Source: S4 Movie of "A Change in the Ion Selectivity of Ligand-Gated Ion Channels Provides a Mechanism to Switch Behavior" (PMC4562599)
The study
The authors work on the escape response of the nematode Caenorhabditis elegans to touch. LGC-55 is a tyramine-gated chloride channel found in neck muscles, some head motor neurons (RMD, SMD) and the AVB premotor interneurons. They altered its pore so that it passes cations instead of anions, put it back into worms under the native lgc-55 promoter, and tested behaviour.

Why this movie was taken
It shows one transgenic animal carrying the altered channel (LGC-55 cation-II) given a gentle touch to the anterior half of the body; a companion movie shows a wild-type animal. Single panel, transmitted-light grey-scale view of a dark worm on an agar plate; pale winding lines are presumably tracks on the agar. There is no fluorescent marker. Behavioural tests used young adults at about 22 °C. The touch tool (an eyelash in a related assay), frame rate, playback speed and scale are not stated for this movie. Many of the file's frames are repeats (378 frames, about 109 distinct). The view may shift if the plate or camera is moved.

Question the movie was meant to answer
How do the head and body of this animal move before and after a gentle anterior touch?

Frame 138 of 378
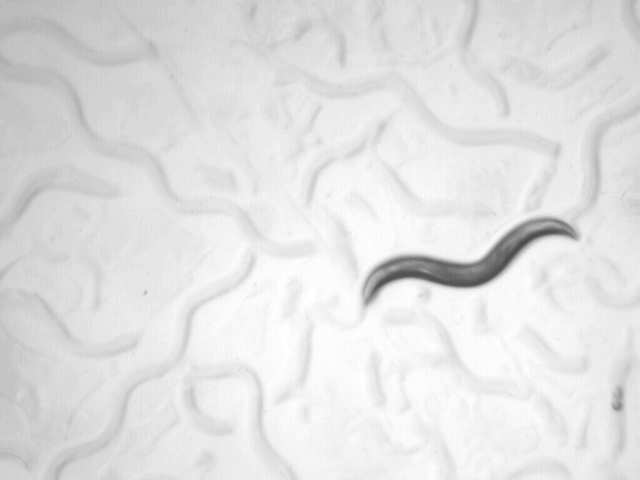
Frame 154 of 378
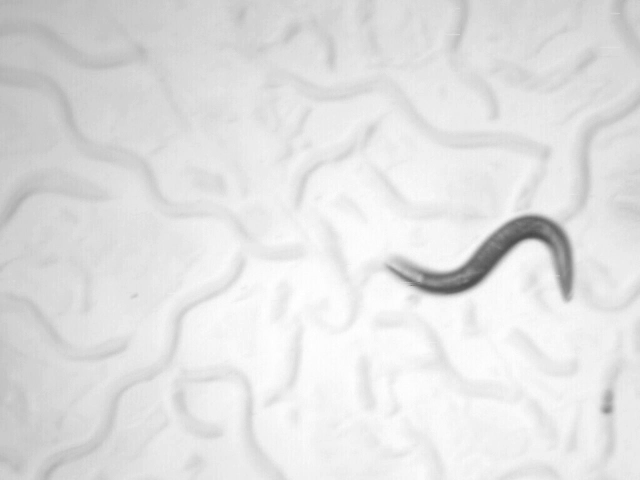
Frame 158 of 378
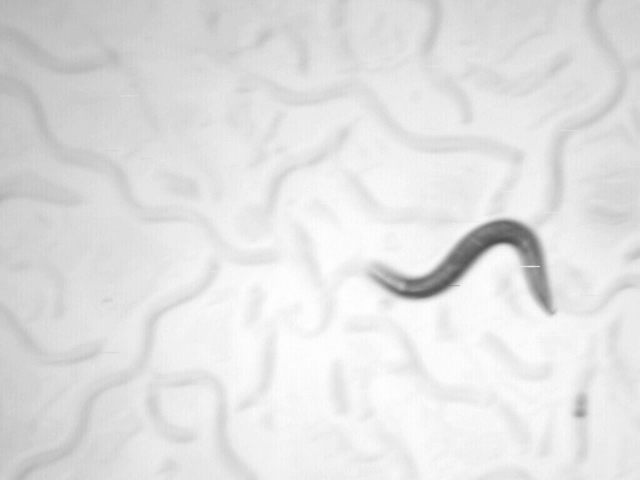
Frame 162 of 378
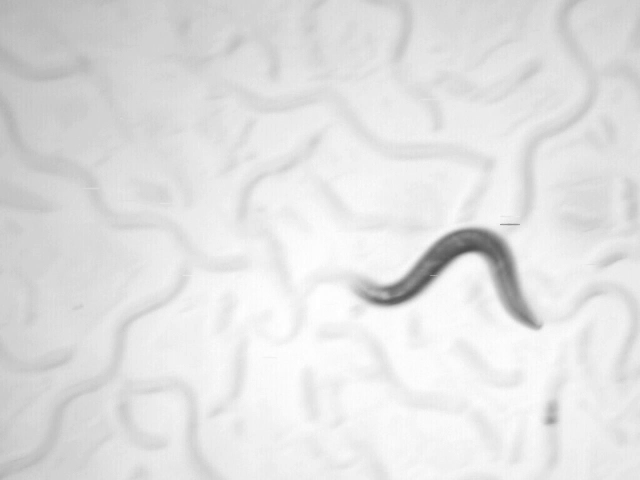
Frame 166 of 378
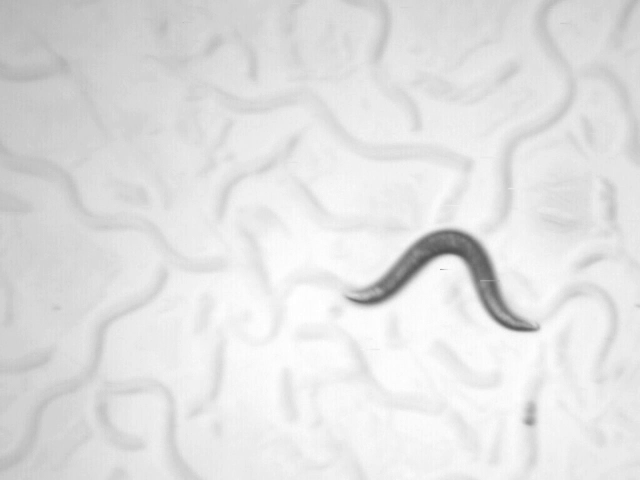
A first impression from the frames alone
The head shortens during each backing bout and re-extends when backing stops. Seen: the head is about 10-15% shorter during the first backing bout than before touch. It regains nearly all its length as backing ends. It loses up to about a tenth again in the second bout (about 227-248) and recovers by 258. At the start of the second bout the nose retreats further than the tail advances, so the animal telescopes as well as slides. Known: wild-type LGC-55 passes chloride and relaxes neck muscle when RIM releases tyramine during reversal. Inference: the altered cation channel makes dorsal and ventral neck muscles contract together, so an escape signal that normally relaxes the neck now shortens it. The repeat within one animal argues against a chance posture. The nose tip is pale and sometimes out of focus, which could exaggerate the loss.

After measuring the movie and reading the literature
Altered worm's neck shortens when touched, then recovers
After one touch to one engineered worm the head measured about an eighth shorter as it backed away and later regained its length, which fits the neck contraction already reported in the source paper, but the wild-type movie shows a smaller dip of the same kind and a second dip is close to the measuring error.

When a worm is touched near the head it backs away. In the wild type, tyramine from RIM relaxes the neck meanwhile. This animal carries a version of the tyramine channel that should excite neck muscle instead. The reader saw the head shorten in each backing bout and re-extend when backing stopped.

The strongest test available in the movies goes against a simple reading. In the wild-type companion, measured the same way, the head also appears to shorten by 7-9% as backing begins and then recovers. The paper's sharper images show wild-type necks lengthening, so much of that is probably the pale nose being lost in the track. Null or tyramine-deficient animals were not filmed being touched, so cause cannot be tested here.

In the one cation animal, one bout of two is clear. Head length falls from 44.4±0.5 px before touch to 37.7 px, 12-15% depending on the nose criterion; a second landmark method agrees. The loss exceeds the wild-type dip, the nose is visible at frames 146-150, and blurring sharp frames removes at most about 1 px. Frames 158-162, where the head looks shortest, are defocused and were dropped.

The second bout is marginal: 3-8%, nothing at the faintest criterion, and no change in head width. The nose does retreat further than the tail at onset, but the trunk shortens too. Re-extension is gradual: it starts while the animal still backs and ends after it has stopped, so 'when backing stops' is too strict.

The source paper already answers the biological question. This movie's legend says the neck hypercontracts on touch; Fig 6B plots neck length before and after touch (cation-II n=26, wild type n=39, null n=32); Fig 6D shows that the light-driven contraction needs tyramine; S4 Fig counts contracting animals. Fig 4 draws the RIM to neck-muscle connection. By eye, the two light movies agree: short blunt cation head, long tapered wild-type head.

What I did not find in the paper is a time course through backing and pausing. Here that rests on one animal, one clear bout, one doubtful bout and a control that dips as well. I put 70% on tyramine-driven neck contraction as the main cause of the first dip, mostly because of the paper's own data, and 40% on the second dip being real. Seen: a transient shortening. Inferred: its mechanism. Low interest; repeating the measurement at high magnification through whole reversals, with null and tdc-1 animals, would settle it.

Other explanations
1. Nose fading into the track or tilting out of the focal plane, which uniform blur does not mimic (about 15% as main cause of the first dip; about 40% for the second). For: wild type shows an apparent 7-9% dip as its nose slides along its own track though the paper finds wild-type necks lengthen; nose pale at 234-258; second dip absent at the faintest criterion. Against: nose visible at 146-150, still 36-39 px against 44.
2. Whole-body shortening or posture common to any genotype at backing onset (about 10% for the first dip, 20% for the second). For: trunk falls about 2-3% in both bouts; wild-type trunk also falls, 320 to 311 px at 204-218; forward bends alone give about 42 px. Against: first head loss is -12 to -15%, trunk -3%.
3. Mechanical recoil of the pressed neck (about 5%, first bout only). Against: it lasts after the hair has left (frames 134-154). For: wild type was touched the same way and also dipped.

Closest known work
PMC4562599 (source, opened): same construct, same nose-to-pharynx measure, same sign and similar size of touch-evoked shortening; tyramine dependence shown with light in unc-3 animals. Differs: before and after only. Left as new: only the gradual recovery, and a possible repeat, in one freely moving animal.
PMC3614513 (opened): in wild type, fast LGC-55 relaxes the neck during backing and slower SER-2 acts later; no cation channel or head-length trace in the passages read.
PMC8932558 (opened): FLP-18/NPR-5 raises neck-muscle calcium and opposes tyramine's suppression of head movements; no head shortening in the passages read.
PMC6062986 (title and abstract opening only): tyramine, GABA neurons and escape.

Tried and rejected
Frames 158-162 (33 px) rejected for defocus. Frames 138-142 and 134-146 rejected because the pharynx landmark jumped. Frames 106-126 excluded: tool merged with worm. Head width: about 20 to 22 px at 146-154 but unchanged (21 to 21) in the second bout, and open to blur; gives no support to a second contraction. My earlier blur test used total length only; repeated on head length. Faint nose criteria over-read onto the track in both movies, e.g. wild-type values above 110 px at 0.95. First drift script failed.

